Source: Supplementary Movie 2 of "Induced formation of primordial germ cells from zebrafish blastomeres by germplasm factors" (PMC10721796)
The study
PGCs are the embryonic precursors of sperm and eggs. The authors inject one-cell zebrafish embryos with mRNAs for germplasm factors, the maternal factors that specify PGCs. They call the treated blastoderm cells induced PGCs (iPGCs), transplant them into host embryos of similar age, and test how they behave.

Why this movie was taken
It is cited where iPGCs are compared with the host's own, endogenous PGCs (ePGCs). The text describes about 10 iPGCs being transplanted per host. Red is most likely the transplanted iPGCs. Green is most likely the host, probably the line Tg(piwil1:egfp-UTRnanos3), whose reporter labels ePGCs; green is also seen across the whole embryo. The caption gives only the movie number, so the colours and host line are inferred from a related experiment in the paper. White arrows are present in the last frame; the text supplied does not explain them. Single panel, fluorescence time-lapse of one embryo. The printed clock runs from 0 to 315 min. No scale bar is visible; orientation is not stated.

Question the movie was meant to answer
How do the number and position of the transplanted cells change over time, and how do they compare with the host's own PGCs?

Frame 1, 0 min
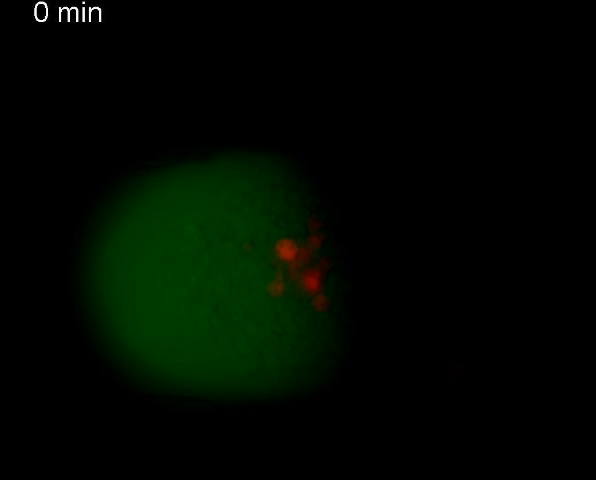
The system is a living zebrafish embryo carrying a small graft of induced germ cells. Normally, the few blastoderm cells that inherit maternal germplasm, a store of RNA and protein, become PGCs. From other work, these cells stay rounded at first, then become motile around the start of gastrulation, pushing forward with blebs. They follow Cxcl12a, sensed by their receptor Cxcr4b, toward the future gonad. The experiment asks whether blastoderm cells given germplasm factors artificially can survive and travel the same way in a host whose gastrulation movements also carry cells passively.

At the start, the iPGCs sit in a loose group near one edge of the embryo, probably close to where they were injected. Roughly eight to ten cell-sized bodies can be made out, fitting the expected dose, though overlap makes the count approximate. Most are rounded, and one still frame cannot show whether any are migrating; a small, faint body lies apart and could be a fragment or a deeper cell.

No ePGCs stand out yet. The host reporter is spread through the embryo, probably from maternal EGFP with some yolk autofluorescence. In other work, the nanos3 3′UTR restricts expression to PGCs as somatic cells clear the mRNA, so contrast should improve with time.

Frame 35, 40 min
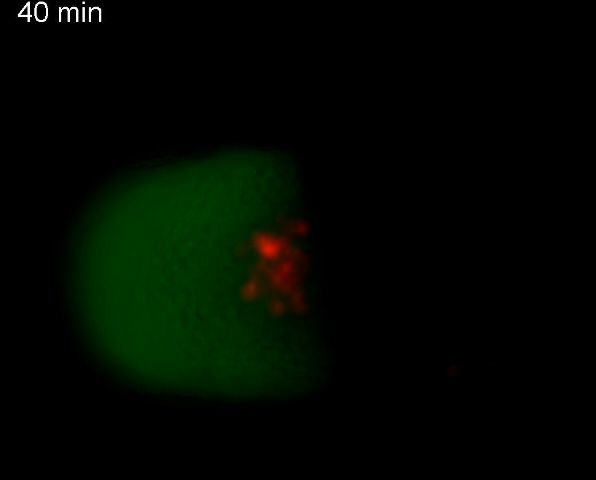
The iPGCs stay together as one loose group and mostly ride with the host tissue, rather than dispersing as independent migrants. In 40 minutes the group shifts toward the pole of the cap by about a tenth of the cap's width, somewhat farther than the pole itself moves outward. The middle of the tissue margin beside the graft draws back the same way while its flanks barely move, which straightens the margin. Most of this displacement is therefore probably passive. It runs opposite to epiboly, the spreading of the blastoderm over the yolk, so epiboly does not explain it; early reshaping of the cap could, and so could a slight embryo turn.

Within the group, neighbours rearrange modestly. The brightest iPGC loses its round outline, and another body appears at the group's flank around 30 min. Division could produce it, but so could a deeper cell rising into focus, so the count remains approximate. The graft also brightens and fills in, perhaps from continued translation of injected reporter mRNA or cells nearing the focal plane. There is no mass loss of iPGCs, and still no distinct ePGCs for comparison.

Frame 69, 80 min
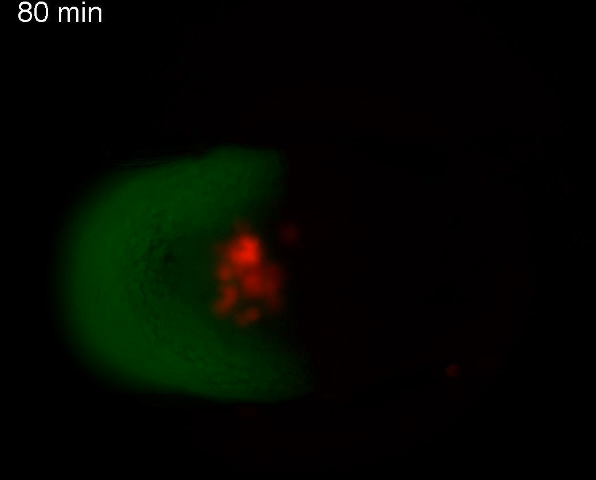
The host blastoderm is probably doming: the yolk cell bulges up beneath it while deep cells intercalate into a thinner, cup-shaped layer. The host signal fades in the middle from about 60 min and forms a crescent around a widening dim core by 80 min. The pole of the cap meanwhile pushes outward while the distant body near the yolk stays put, so the cap is lengthening rather than the whole embryo drifting. From other work, epiboly starts with this animalward doming of the yolk (PMC3744077).

The iPGC group moves deeper into this concavity, two to three times as far as the pole extends. The middle of the margin recedes nearly as far, so local tissue movement probably carries the graft.

One dim iPGC stays near the margin and separates from the group, which could reflect weaker attachment or passive shear rather than migration. Paired and elongated bodies along the group's edge suggest rearrangement or division, but overlap prevents a firm count. Since the distant body and the background brighten too, the graft's gain is not specific to iPGCs. No ePGCs are distinct yet.

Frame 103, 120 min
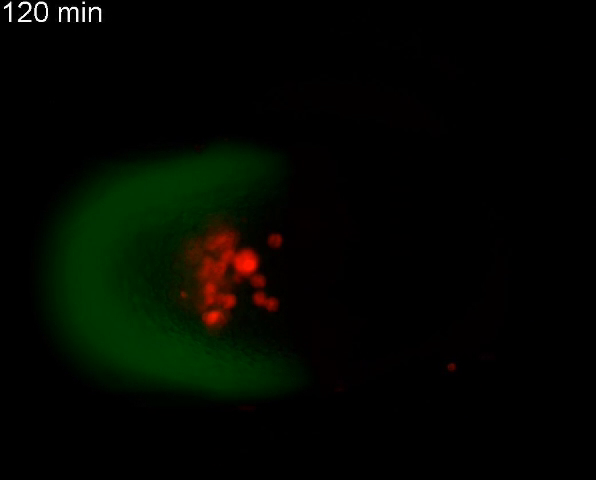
The graft is separating into two populations that move differently. Most iPGCs, crowded in a hazy mass, keep shifting deeper into the host's cup, away from the margin. The large, brightest body stays almost in place, and four or so small rounded ones lag near the margin, so a clear gap opens between 90 and 120 min.

The mass moves slowly and together, which fits transport by surrounding host tissue better than individual chemotaxis. The laggards probably lack firm contact with that tissue; they could be superficial cells, or rounded, extruded or dying fragments. They sharpen abruptly at 90 min together with the distant body, suggesting a refocus onto a shared plane. Blur had therefore merged several bodies, and the graft was less cohesive than I described. The newly resolved bodies are not evidence of division.

The brightest body looks lobed around 100 min, so it may be a tight cell cluster. The host crescent's dim core widens further, but the refocus weakens this as evidence for doming. No ePGCs stand out.

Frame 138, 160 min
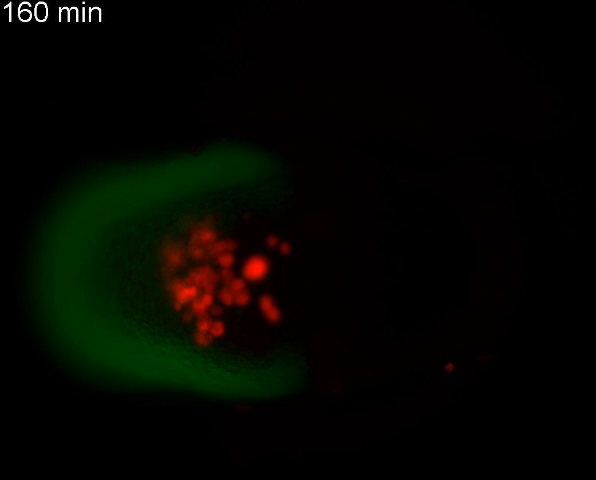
The iPGCs are probably dividing and loosening into smaller, separate cells. The lone rounded cell at the margin becomes two smaller bodies between 125 and 130 min, and they stay apart, as expected of division without growth. The bright body at the flank of the mass likewise resolves into about three by 160 min. More than 20 bodies now show, above the stated dose, although overlap and improving focus inflate the apparent gain. Fragmentation is a less likely alternative.

The mass broadens in several directions while its leading side advances deeper into the host's cup, farther than the host outline shifts. This fits local mixing as host cells intercalate; directed migration is not evident. One laggard and its apparent progeny join the mass, so my view of the laggards as poorly attached or dying was too general. The brightest body edges toward the margin and stays large, smooth and unsplit after losing contact with the mass by 150 min, which weakens the cluster interpretation; it may be a cell failing to divide. No ePGCs stand out.

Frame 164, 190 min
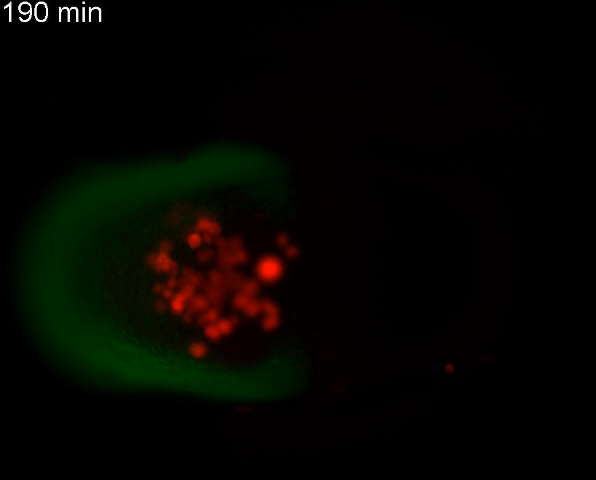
The iPGCs are now spreading apart. Host deep cells intercalating among them and thinning the blastoderm could do this, and in other zebrafish embryos such intercalations run in all directions (PMC3744077), but no host cell is followed here. The graft widens in opposite directions: its leading cells shift away from the margin while others approach the margin. A gap opens within the mass by about 175 min. The leading cells only keep pace with the pole of the cap, which is still extending, so, unlike in the previous interval, they do not clearly gain on the tissue.

One iPGC separates from its neighbours by 170 min and moves slowly outward. This could be early motility, but divergent tissue flow explains it equally well. The brightest body becomes rounder and drifts toward the margin with the small pair, their spacing changing little, as expected of shared passive transport. The mass also meets the elongated laggard, so its isolation was temporary.

Smaller bodies at the leading side suggest further division, and about 30 can now be counted, although the mass's hazy centre shows that cells are changing depth, which limits counting. No ePGCs stand out.

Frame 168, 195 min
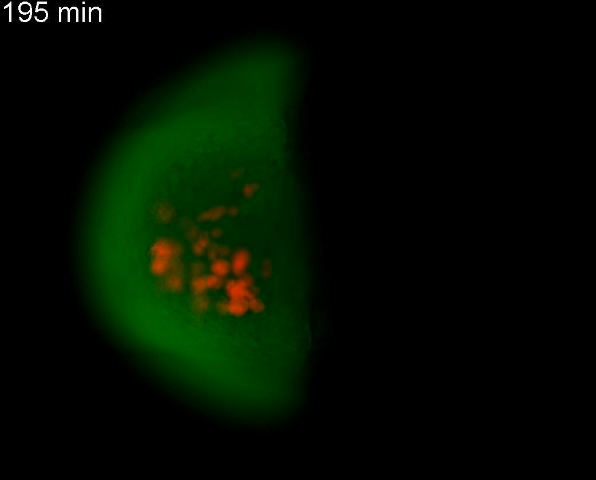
The embryo cannot have reshaped this much in five minutes, so the recording was probably interrupted and the embryo turned or remounted, or another embryo was substituted. The host cap is suddenly much broader along its margin, its reporter is brighter, and its dim core is partly filled. No iPGC can be matched securely across the break, so apparent displacements and brightness changes here say nothing about migration or expression.

The new view does show iPGCs spread through a host blastoderm with a nearly straight margin, consistent with a cap undergoing epiboly. They occupy a compact group near the margin, another deeper in the cap, and scattered single cells between and beyond them. A few look elongated, which could reflect motility, intercalation or overlapping cells.

The large bright body and the distant one are no longer visible; whether they were lost or hidden is unclear. My doming interpretation also weakens, because the dim core depended partly on view or exposure. No ePGCs stand out.

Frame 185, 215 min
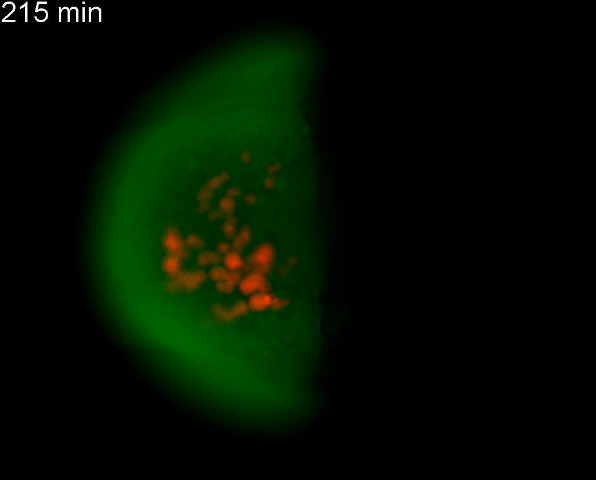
The iPGCs now stop moving as one population: most are probably still carried by host tissue, while a few could be migrating. The tissue margin advances slightly farther than the far edge of the cap, and marginal iPGCs shift more than deeper ones, as expected if epiboly stretches the blastoderm between them. A small roll of the embryo would look similar.

One faint iPGC, or small cluster, stands apart. In 20 minutes it travels steadily from the deep side toward the margin and sideways, several times farther than the bright pair it started near, and stretches into a chain beside slower cells. Active motility would explain this, but so would faster flow in another tissue layer. It weakens my view of purely passive transport.

The compact marginal group also loosens into separate clumps. A notched outlying body resolves into two by 200 min, probably by division. Two small host-reporter spots beside the outlying iPGCs persist from 200 to 215 min and drift marginward with the tissue. They are only slightly brighter than the tissue around them, so they are the first candidates for ePGCs rather than firm identifications.

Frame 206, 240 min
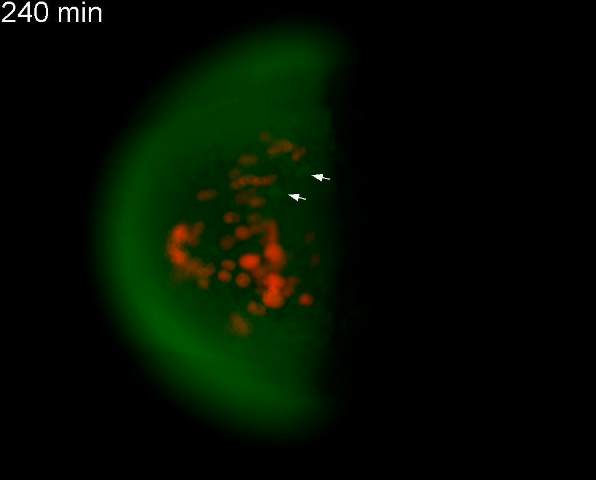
The host's own germ cells are probably becoming visible just as the graft spreads toward them. Two faint host-reporter spots, marked by arrows from 225 and 230 min, lie between the outlying iPGCs and the tissue margin; they continue the two candidates already followed. They are now about a fifth brighter than their surroundings, while the surrounding host signal dims. That contrast fits nanos3 3′UTR retention in ePGCs: in other work, miR-430 clears such mRNA from the soma while Dnd1 protects it in PGCs (PMC6441407). Bleaching or focus could also contribute. The spots drift mainly marginward with the tissue, so they show no clear independent movement yet.

The iPGCs disperse unevenly. The deep group shifts about as far as the cap's outer edge, as passive transport predicts. The outlying cells shift farther than the margin, also moving away from the main graft, and one bright cell leaves the marginal group and outpaces the margin. These are the best candidates for motility, although local flow remains possible; proximity to ePGCs does not show attraction. The stretched chain separates into distinct bodies, so it was several cells, not one migrating cell.

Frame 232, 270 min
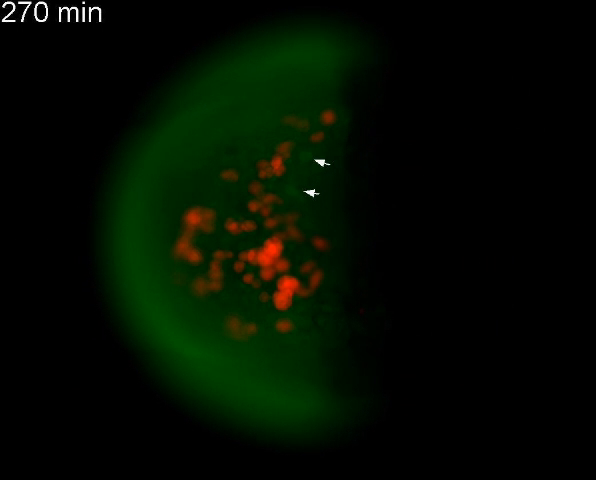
The iPGCs keep dividing and mixing into a host blastoderm in epiboly. The margin advances while the cap's far edge barely moves, and deep iPGCs trail behind the margin, as expected of stretching tissue. By 265 to 270 min a much fainter host layer begins to show on the yolk beyond the sharp margin. Near the graft's centre, rounded iPGCs give way to clusters of smaller bodies by 255 min, most likely by division, though emerging cells could add some. The two brightest bodies move together, and the row of iPGCs folds into a compact cluster by 250 min, showing that neighbours rearrange locally.

The outlying iPGCs travel farther than the margin and pass the nearest arrowed ePGC, ending between it and the margin. This strengthens the case for motility without suggesting attraction, although layers flowing at different speeds could do the same. One iPGC on the opposite flank also outpaces the margin. The bright cell I called a motile candidate now lags the margin, weakening that claim.

The two presumed ePGCs drift apart, one mainly sideways, the same way as the outlying iPGCs, and one marginward by about as much as the tissue margin advances. Each remains a single spot, so neither divides visibly in this interval, and tissue flow could still account for both paths.

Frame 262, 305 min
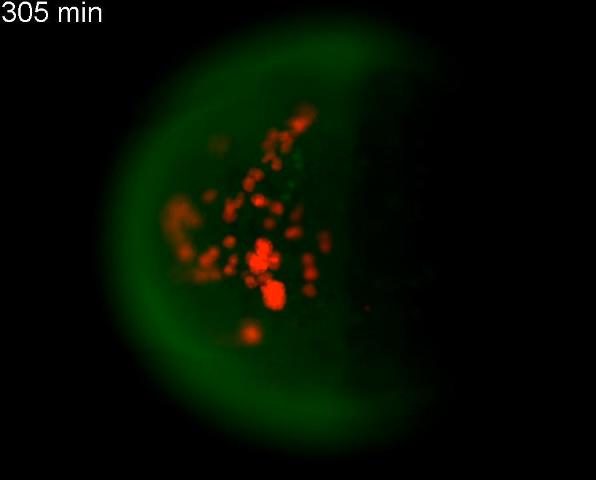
The two visible host germ cells probably divide. Each presumed ePGC is a single spot through 295 min and a close pair by 300 min, so four spots form a row at 305 min. In other work PGCs divide about three times on the way to the gonad (PMC8260996), and this reporter marks them from shield stage (PMC6441407), which fits.

The host layers also come apart, as gastrulation may be starting. The sharp margin, probably of the deep cells, stalls from about 265 min, which fits a pause while the germ ring forms, when marginal cells turn back toward the animal pole. The faint outer layer, probably enveloping layer and yolk syncytial layer, keeps spreading over the yolk, by roughly a seventh of the cap's width. In normal embryos of another study the two margins advance together (PMC3008747), so this wide a gap may be unusual. Much of the graft shifts slightly away from the margin, and the deep iPGCs blur.

The iPGCs do not share one speed. The iPGC on the opposite flank retreats and joins a dim cluster; the bright pair closes into one knobbly clump, probably of adhering cells. The outermost iPGC reverses after 280 min and retreats about three times as far as the neighbouring ePGC had drawn back before 280 min, while that ePGC then holds its place. The two cell types are therefore not simply carried together. Another iPGC lies against this ePGC at 285 to 295 min, which shows contact, not attraction.

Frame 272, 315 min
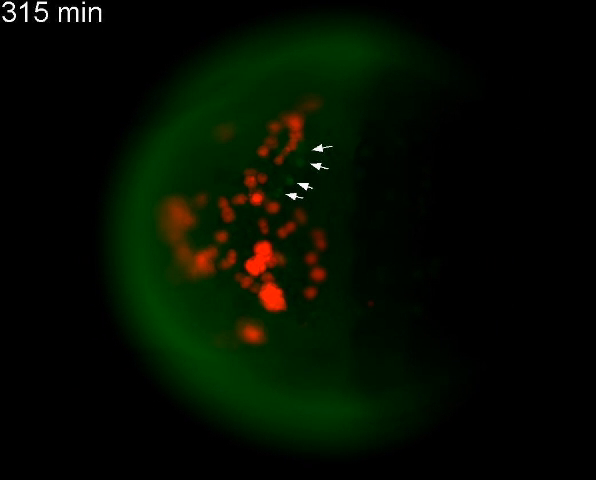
The host layers keep sliding apart: the faint outer layer spreads well beyond the sharp margin in these ten minutes, while the margin itself advances only slightly and the cap's far edge is almost still. The iPGCs nearest the margin move forward with it. The central iPGCs hold their place and the deep, blurred ones shift back slightly, so the graft lengthens a little along the axis from cap to margin. Renewed epiboly of the margin would explain this; internalised cells held beneath an advancing sheet would too. The unequal movements make an embryo roll a poorer explanation.

The outlying iPGCs have stopped retreating and rearrange instead. One draws out a thin process by 310 min and joins its neighbours in a strand by 315 min, its end reaching toward the ePGC row, which could be active protrusion, stretching or alignment. A nearby pair becomes three smaller bodies, probably by division.

The four arrowed spots, presumably ePGCs after one division each, hold their row. The two middle spots stay distinct while the two at the ends fade, so focus is a likelier cause than loss of reporter in all of them. They move little while these iPGCs rearrange. By the end, the iPGCs are numerous and dispersed, with some beside the ePGC row but not gathered with it. The break at 195 min prevents an exact count of proliferation, and directed migration remains unproven.

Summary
In normal development, inherited germplasm makes a few blastoderm cells PGCs, which other work shows later migrate by following Cxcl12a. Here blastoderm cells given germplasm factors, the iPGCs, survive in a host that is reshaping itself. At 0 min, roughly eight to ten sit in a loose group. By 120 min most have shifted together into the host's cup, away from the margin, probably carried by tissue as the cap lengthens and domes. Between 125 and 160 min, bodies split into smaller ones, probably by division without growth, and by 190 min the graft spreads. A break at 195 min prevents cell tracking and may even mark a change of embryo. Afterwards the margin advances in epiboly until about 265 min, while iPGCs multiply and scatter unevenly. Two presumed ePGCs can be followed faintly from about 200 min and gain contrast, as expected if the nanos3 3′UTR preserves reporter mRNA in germ cells. The sharp margin then stalls, possibly at gastrulation onset, while a faint outer layer keeps spreading over the yolk. Each presumed ePGC splits in two between 295 and 300 min. By 315 min, dispersed iPGCs lie beside the row of four ePGC spots.

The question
The movie answers this partly. iPGCs increase from about ten bodies (0 min) to more than 20 (160 min) and about 30 (190 min); after the break about 25 to 30 can be counted, rising to about 40 to 45 by 240 min and staying near 40 to 315 min. Division probably explains much of this, although overlap, focus and the break make the counts approximate. They change from one group to cells scattered between the deep cap and the margin (0, 120, 240 and 315 min). The comparison with ePGCs is limited: two spots become four, one apparent division each, and they are faint and identified only by inference. No ePGC is visible before the break, when the iPGC count rises most, so the movie cannot show that iPGCs divide faster. The ePGCs stay in one place near the margin, whereas outlying iPGCs pass them, turn back and rearrange. Some iPGCs touch or end near them, but most lie elsewhere. Shared tissue flow explains much of the movement, so equivalent migration and attraction to ePGCs are not shown.

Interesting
First, large, bright iPGC bodies persist among small, scattered cells (120 and 315 min). They could be cells that fail to divide or tightly adherent clusters, perhaps reflecting unequal germplasm dose. I am moderately sure of the difference, unsure of its cause. Confocal imaging with membrane and nuclear markers, plus measured germplasm protein, would test this.

Second, outlying iPGCs outpace the margin and pass a presumed ePGC by 270 min, then retreat after 280 min while that ePGC stays put. I am confident that the two part ways. The cause could be motility, internalization or flow between layers, and confidence in motility is low. Three-dimensional tracking beside host nuclei and co-transplanted control cells, with Cxcr4b-deficient iPGCs, would separate these.

Third, outlying iPGCs form a strand near the ePGC row at 315 min, after one extends a thin process at 310 min. It could reflect adhesion, protrusion or passive alignment; I am confident of the arrangement only. Membrane and actin reporters, with E-cadherin perturbation in the grafted cells, would help.

